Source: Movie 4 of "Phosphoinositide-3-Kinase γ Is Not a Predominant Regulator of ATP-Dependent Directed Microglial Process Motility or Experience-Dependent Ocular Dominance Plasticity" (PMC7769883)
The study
The authors film microglia in mouse cortex, in acute brain slices and in living animals, and use drugs and knock-out mice to test what the ATP/ADP receptor P2Y12 and the lipid kinase PI3Kγ do in them.

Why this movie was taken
It tests a PI3Kγ inhibitor during focal ATP release. Acute cortical slices from Cx3cr1-EGFP/+ mice, in which microglia express EGFP (green), were imaged by two-photon microscopy. A glass pipette holding 1 mM ATP and a rhodamine dye gave one pressure pulse (100 ms) near time 0; the dye can leak into the imaging field at early time points. The on-screen labels indicate two clips shown one after the other: "Control" (0.1% DMSO vehicle), then "IPI-549 (1 µM)", bath-applied from 10-15 min before imaging. The clock appears to restart for the second clip. Frames are maximum projections of about 20 µm of tissue, one per minute, for 30 min. Scale bar 20 µm.

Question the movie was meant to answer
How do microglia behave after a local puff of ATP, and does this differ when PI3Kγ is inhibited?

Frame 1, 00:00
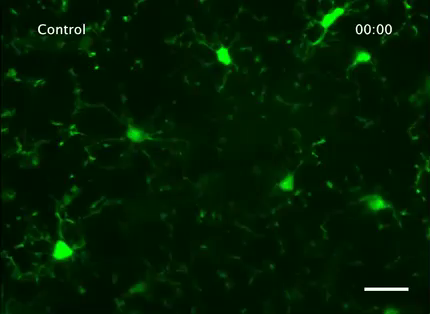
Microglia, the brain's resident immune cells, are at or near their surveying state here, with no coordinated response to ATP yet. EGFP, expressed from the Cx3cr1 locus, fills the cells and shows about seven well-separated bright somata, neighbours mostly 40-60 µm apart, in keeping with the separate territories microglia hold in healthy cortex. Thin, branched processes leave several somata in different directions. The many short fragments between them are probably branches that are too fine to resolve throughout or run out of the 20 µm projected slab. No processes converge on a common point, and the centre of the field is sparsely filled. Neither the pipette tip nor a clear dye cloud is visible, so this frame cannot place the ATP source or show whether the pulse has already been given.

In other work, such processes constantly extend and retract, and ATP leaking from damaged cells draws them in. Ectoenzymes convert ATP to ADP, the main agonist of P2Y12. This Gi-coupled receptor releases Gβγ, which can activate PI3Kγ to make PIP3, a membrane lipid that can help direct actin assembly. The puff mimics a focal injury signal; this vehicle clip sets the reference for asking whether directed process growth needs PI3Kγ.

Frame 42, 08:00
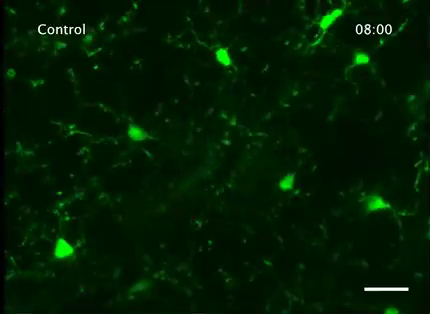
The microglia are sending processes into the tissue between them from several sides, while their somata stay in place. From about 2 min, small EGFP-filled fragments appear in the formerly sparse centre. By 5 min they form a loose, broken ring, and by 8 min this has tightened by several micrometres, including a short chain below the upper central soma. An inward-moving ring is what many separate process tips would make if each advanced toward one point. That upper central cell's own downward branch has faded, and long arbor branches on the left cells thin out, so cells seem to remodel existing branches as well as add new ones. Fragments cannot be traced to parent cells, and branches leaving the slab would look the same; the break-up of the central-right cell's branched process coincides with a video-compression refresh and is uncertain.

The build-up over minutes fits actin-driven extension steered by P2Y12 as ATP and ADP spread, a mechanism inferred from other work. A faint band, probably the pipette shank, now points into the narrowing gap, so the ATP source probably lies there. The response is not yet uniform: the lower-right cell keeps a long process pointing outward, and no tight focus has formed.

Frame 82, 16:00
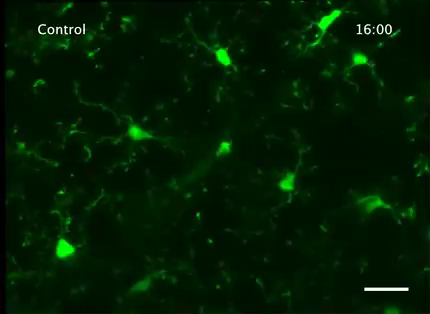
The microglia have gathered process material into one compact focus between the upper central, left and central-right cells. The scattered EGFP-filled fragments there draw together between 8 and 10 min into a spot about 5 µm across at half height, which brightens by about 12 min and then holds. It assembles in place while the established somata barely move, so it is probably a cluster of process tips rather than an arriving cell. The faint band that probably marks the pipette shank leads to it, which would put the ATP source at the focus. Known P2Y12-guided chemotaxis would explain this, with tips halting where ATP/ADP was highest; in other slices, processes converge in the same way on a pipette filled with ATP (PMC5783715).

Once the focus has formed, its surroundings clear, and the left cell's long process, pointing away from it, becomes more continuous. Some arbors are probably resuming surveillance as nucleotide is broken down. The central-right cell's upward branch reappears by 9 min, abruptly and at a video-compression refresh, so it may never have been lost.

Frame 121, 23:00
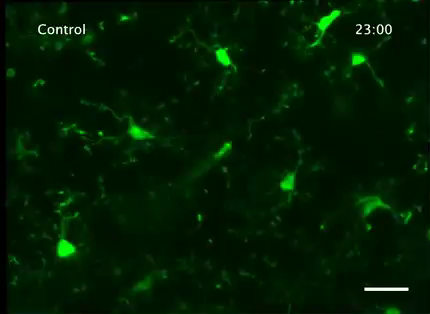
The microglia hold their process material at the focus but rearrange it there, while several arbors remodel independently. The clustered EGFP-filled material lengthens from about 17 min, from a 5 µm spot to a streak about 8 µm long along the faint band, while its total signal changes little. The same material is therefore being redistributed rather than lost or greatly added to. Its tips are probably spreading along the pipette glass. It looks slightly dimmer at 23 min, but that drop coincides with a video-compression refresh and cannot be read as dispersal.

Away from the focus, the lower-left cell extends a bulb-tipped side branch from its upward trunk at 21-22 min, while a fragment lying between it and the focus breaks up. The left cell's long outward process loses about 8 µm from its end, and one of the upper-right cell's two lower branches fades. By 22 min a thin process chain approaches the focus from the upper right. These mixed directions, around stationary somata, fit a return to local surveillance more than continued uniform attraction.

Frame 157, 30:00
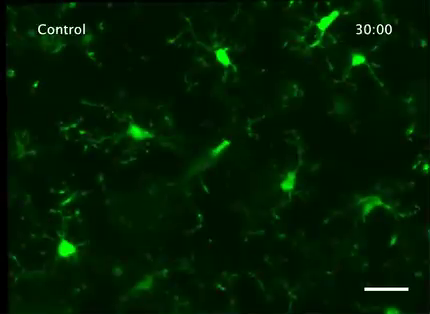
The microglia keep their process material at the focus while their arbors go on remodelling separately. The EGFP-filled streak does not disperse: it stays about 8-9 µm long, straight-sided and blunt-ended, and is at least as bright by 30 min. It remains in line with the faint band, which widens away from it like a pipette shank, so processes have probably grown along or into the glass tip. Adhesion to glass or residual ATP leak could hold them there long after a 100 ms pulse.

Elsewhere, the upper central cell's downward branch fades around 28 min, the left cell's long outward process becomes thin and beaded, and the lower-left soma puts out short new processes. The chain upper right of the focus breaks up without visibly joining it. With somata still in place, the vehicle response is process recruitment to a lasting focus rather than cell migration, alongside what looks like resumed surveillance. The inhibitor clip can now be compared against this.

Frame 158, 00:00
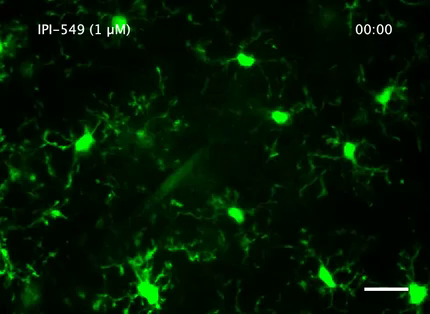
The microglia in this new field, bathed in the PI3Kγ inhibitor IPI-549 for at least 10 min, are still ramified and show no coordinated response to ATP. About ten EGFP-filled somata keep separate territories, and their branched processes point in many directions, including away from the centre. So brief inhibition has not collapsed the arbors, which suggests that holding this branched shape does not depend acutely on PI3Kγ. One frame cannot show whether the branches are moving normally.

A faint band tapering toward the sparse centre is probably the pipette, which supports reading the similar band in the control as its shank. No process material is gathered at the likely tip, and the nearest somata are about 30-45 µm away, within plausible reach of their processes. These arbors look fuller and brighter than the control's, but these are different cells, probably in a different slice, so that is not a drug effect. If PI3Kγ carries the P2Y12 signal to actin, convergence here should be slower or weaker than the control's 8-12 min build-up.

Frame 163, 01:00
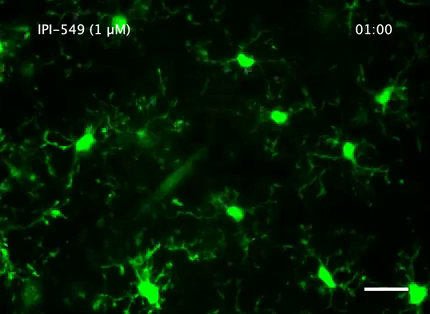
The microglia have not visibly responded after one minute in IPI-549: their somata and main branches hold their places, and no EGFP-filled process material has gathered ahead of the likely pipette tip. This does not yet show an effect of the inhibitor, because the control cells put fragments into their sparse centre only from about 2 min.

The tissue around the pipette has changed slightly. A weak diffuse haze between the central somata fades, leaving the tapering shank better defined. This is probably leaked pipette dye diffusing away, which would suggest that solution entered the tissue near time 0, although a change in background level between frames could look similar. If ATP came out with the dye, it should also be diluting and being converted to ADP, so P2Y12 may already be engaged before any process visibly moves. The thin branch below the central-right soma looks more broken, but one frame cannot separate remodelling from a slight focus or image-quality change.

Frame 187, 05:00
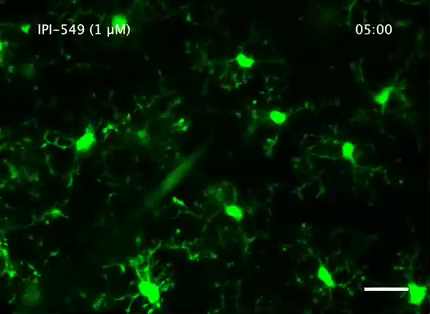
Microglia in IPI-549 have begun a polarised process response, so PI3Kγ inhibition has not blocked its start. Between 1 and 2 min the upper central cell puts out short EGFP-filled processes on its side facing the pipette. By 5 min they form a branched tuft reaching about 13 µm, its leading edge advancing at roughly 2 µm/min. The lower central cell raises finger-like processes toward the tip region, fragments appear on the pipette-facing side of the central-right cell, and its broken lower branch thickens into a compact one. Meanwhile a thin process between the left and upper cells largely disappears, and several outer branches look sparser, suggesting concurrent retraction. Somata stay put.

Similar timing in separate cells around the likely tip supports ATP having been released. P2Y12 probably still reaches the actin machinery, through another route or residual PI3Kγ activity. No material has gathered at the tip, but the control had not formed its focus this early either, so later convergence remains the test.

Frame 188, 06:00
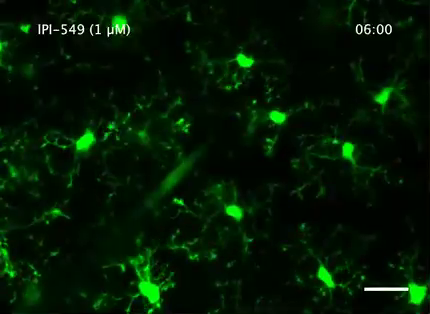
Microglia in IPI-549 are still remodelling their processes locally, with little net advance toward the likely pipette tip during this minute. The clearest change is in the lower-left cell: its long branch, nearly continuous at 5 min, loses a stretch of about 5 µm close to its bushy base. The distal part stays in place and gains short EGFP-filled side twigs on its pipette-facing side, one joining a previously isolated spot. The same arbor is probably thinning in one segment while adding actin-driven twigs in another, although a branch leaving the imaged slab could also produce the gap.

The process ending beside the pipette shank becomes broader and more lobed without moving closer, perhaps a probing tip. The upper central cell's tuft holds its reach, somata stay put, and no material gathers at the tip. One slow minute cannot be read as inhibition, since the control's focus formed only at 8-12 min.

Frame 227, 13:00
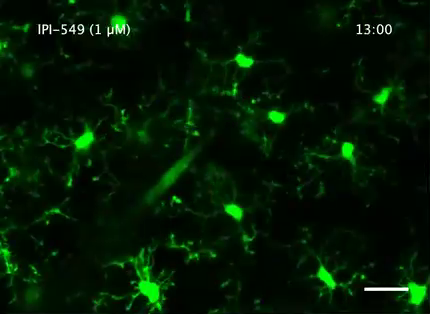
Microglia in IPI-549 are still sending processes toward the pipette from several sides, but by 13 min they have not gathered them into a compact focus like the one that formed in the control at 8-10 min. Instead their tips stand as a slow, open front around an empty area ahead of the shank. On the left, EGFP-filled fragments line up by 12-13 min into a strand about 20 µm long that runs across the direction of advance and passes close to the glass; it is probably a row of tips forming one edge of this front. The lower central cell's granular dome grows by about 5 µm, and fragments beside the central-right cell expand into a fan facing the same area.

The upper central cell's bushy tuft resolves into straight processes ending in a brighter bar of tips, but its front moves only 2-3 µm after 6 min, against roughly 2 µm/min earlier. The left cell's beaded chain breaks up, and somata hold still.

Extension therefore persists with the inhibitor, while its advance has slowed. PI3Kγ may normally help many tips sustain a common direction, but tip depth or ATP dose could also differ between these two fields.

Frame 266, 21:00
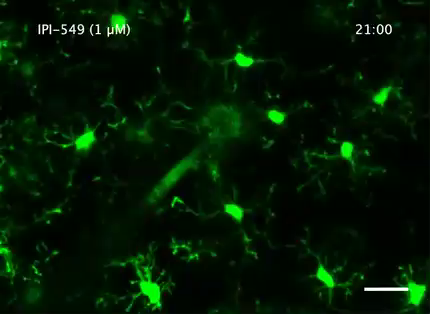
Microglia in IPI-549 are closing in on the source from all sides, later than the control, so PI3Kγ inhibition does not abolish gathering. The front of EGFP-filled tips from the upper central, central-right, lower central and left sides creeps inward at under 1 µm/min until 18 min, then speeds up to nearly 2 µm/min on the upper central side. Between 18 and 20 min it becomes a granular ring around a dim centre. By 21 min it is a hazy cluster about 18 µm across, against the control's compact 5 µm focus at 10 min. The left-hand strand moves inward with this front and merges into the ring, leaving thin curved processes that point at it. The lower central cell's dome condenses into a short streak toward it, while somata stay put.

This probably reflects many fine tips advancing inward, through residual PI3Kγ or another P2Y12 route. Leaked dye could add haze, but the fragments preceding the ring favour processes. Tips meeting the steepest part of the gradient, or crowding into a smaller area, could explain the late acceleration.

The cluster lies about 15 µm beyond the visible shank, so the true tip is probably too faint to see. Tip depth and ATP dose could still explain the lag.

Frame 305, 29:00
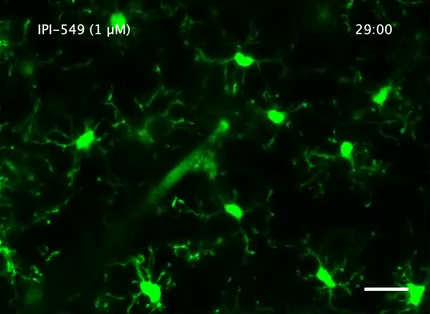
Microglia in IPI-549 bring their front of processes together at one point: the loose cluster contracts from about 18 µm to a 12 µm ring at 22 min, a bright 7-8 µm spot by 23 min and a 6 µm spot by 24 min, then tightens to about 5 µm and holds. Leaked dye should spread rather than contract and brighten, so this is probably a front of process tips closing inward, its radius shrinking at roughly 2 µm/min. The focus ends up as compact as the control's. The difference is timing, 23-24 against about 10 min. Slower, less persistent extension without full PI3Kγ signalling could explain this, as could a different ATP dose or tip depth.

From 26 min, EGFP-filled material bridges the spot and the shank, placing the focus at the likely pipette tip. The lower central cell's streak does not join the spot; it widens into a granular patch reaching the shank behind the tip, suggesting adhesion to glass. The left cell's outward branches and processes left of the focus become more continuous, consistent with resumed surveillance, while somata stay put.

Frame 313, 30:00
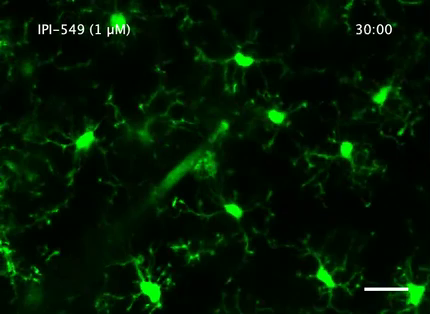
Microglia in IPI-549 hold their process material at the pipette tip while the second accumulation beside the shank keeps remodelling. The EGFP-filled spot, now about 4 µm across, stays bridged to the shank. About 20 µm behind it, the lower central cell's patch loses its trailing corner and becomes a rounded, open mesh roughly 11 µm wide. Faint strands now run from that cell toward the patch, supporting it as the parent. A mesh is more likely to be fine, interlaced branches spreading on glass than leaked dye, so part of the response has stopped short of the tip.

Fine branches look more continuous across the whole field, which is probably a sharper image rather than regrowth in one minute. Somata remain in place.

Both conditions therefore end with processes gathered at the source without cell migration, but the inhibited cells took about twice as long as this control. That fits PI3Kγ supporting the speed or directional persistence of extension rather than being indispensable, although one clip per condition cannot exclude differences in ATP dose, tip depth or slice.

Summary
Microglia detect ATP and its product ADP as injury signals. P2Y12, a Gi-coupled receptor, is known to steer their processes toward the source (PMC6916289), and its effect on process extension has been linked to PI3K signalling (PMC7290360). In vehicle, EGFP-filled fragments entered the sparse centre from about 2 min, formed a loose ring that narrowed between 5 and 8 min, and drew into a focus about 5 µm across by 10 min, which brightened by 12 min. From about 17 min it lengthened into an 8 µm streak along the probable pipette and persisted to 30 min, while other arbors remodelled independently.

In IPI-549, microglia started ramified, and the upper central cell extended processes at 1-2 min. From about 6 min tips from several cells formed an open front that advanced slowly. It closed into a ring at 18-20 min, an 18 µm cluster at 21 min and a 6 µm spot by 24 min. From 26 min, material bridged this spot to the shank, while a second, mesh-like patch built up beside the glass. Established somata moved less than 2 µm in both clips, so the cells responded by sending processes rather than migrating.

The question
After ATP, microglia send processes to the source without moving their somata. With PI3Kγ inhibited they still begin within minutes and still converge, but the compact focus appears at 23-24 min instead of about 10 min. Longer reach does not explain the lag: the nearest soma is about 25 µm from the focus in IPI-549 and 33 µm in control, and the last 17 µm took roughly 17 min in the inhibitor (upper central side) against 4-5 min in control (central-right side).

The movie answers partly. Process attraction is clear, and slowing is visible, but this control is a fast one: in the study's other vehicle clips the focus forms at about 13, 18-19 and 20-22 min. The IPI-549 time is therefore only a little beyond the slowest control. A PI3Kγ knock-out clip is later still, at about 29-30 min, whereas clips with P2Y12 knocked out or blocked form no focus. Together these suggest PI3Kγ speeds P2Y12-dependent convergence without being indispensable, but differences in ATP dose, tip depth or slice remain possible.

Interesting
First, early extension and later advance seem separable: in IPI-549 the upper central tuft grew at about 2 µm/min until 5-6 min, then its front moved only 2-3 µm by 13 min. PI3Kγ may sustain directed advance more than start growth. Confidence is low to moderate, since a plateau also occurs in one vehicle clip. Tracking single tips over repeated puffs, with PIP3 reporters and PI3Kγ-null cells, would test this.

Second, the front closed late but quickly, its radius shrinking at roughly 2 µm/min between 21 and 24 min. A vehicle clip also holds a ring for several minutes before it collapses, so slow approach and fast closure may belong to the normal response, with inhibition lengthening the slow phase. Steeper gradients near the source or ATP relayed from other cells could drive closure. Confidence is low; ATP sensors and faster volumetric imaging could separate these.

Third, process material outlasted the brief pulse: a streak persisted along the glass in control, and a mesh formed about 20 µm behind the tip in IPI-549. Adhesion or residual ATP leak could hold it. Confidence is moderate for persistence and low for cause. Vehicle-filled pipettes, coated glass, late apyrase and pipette-free ATP uncaging would distinguish them.

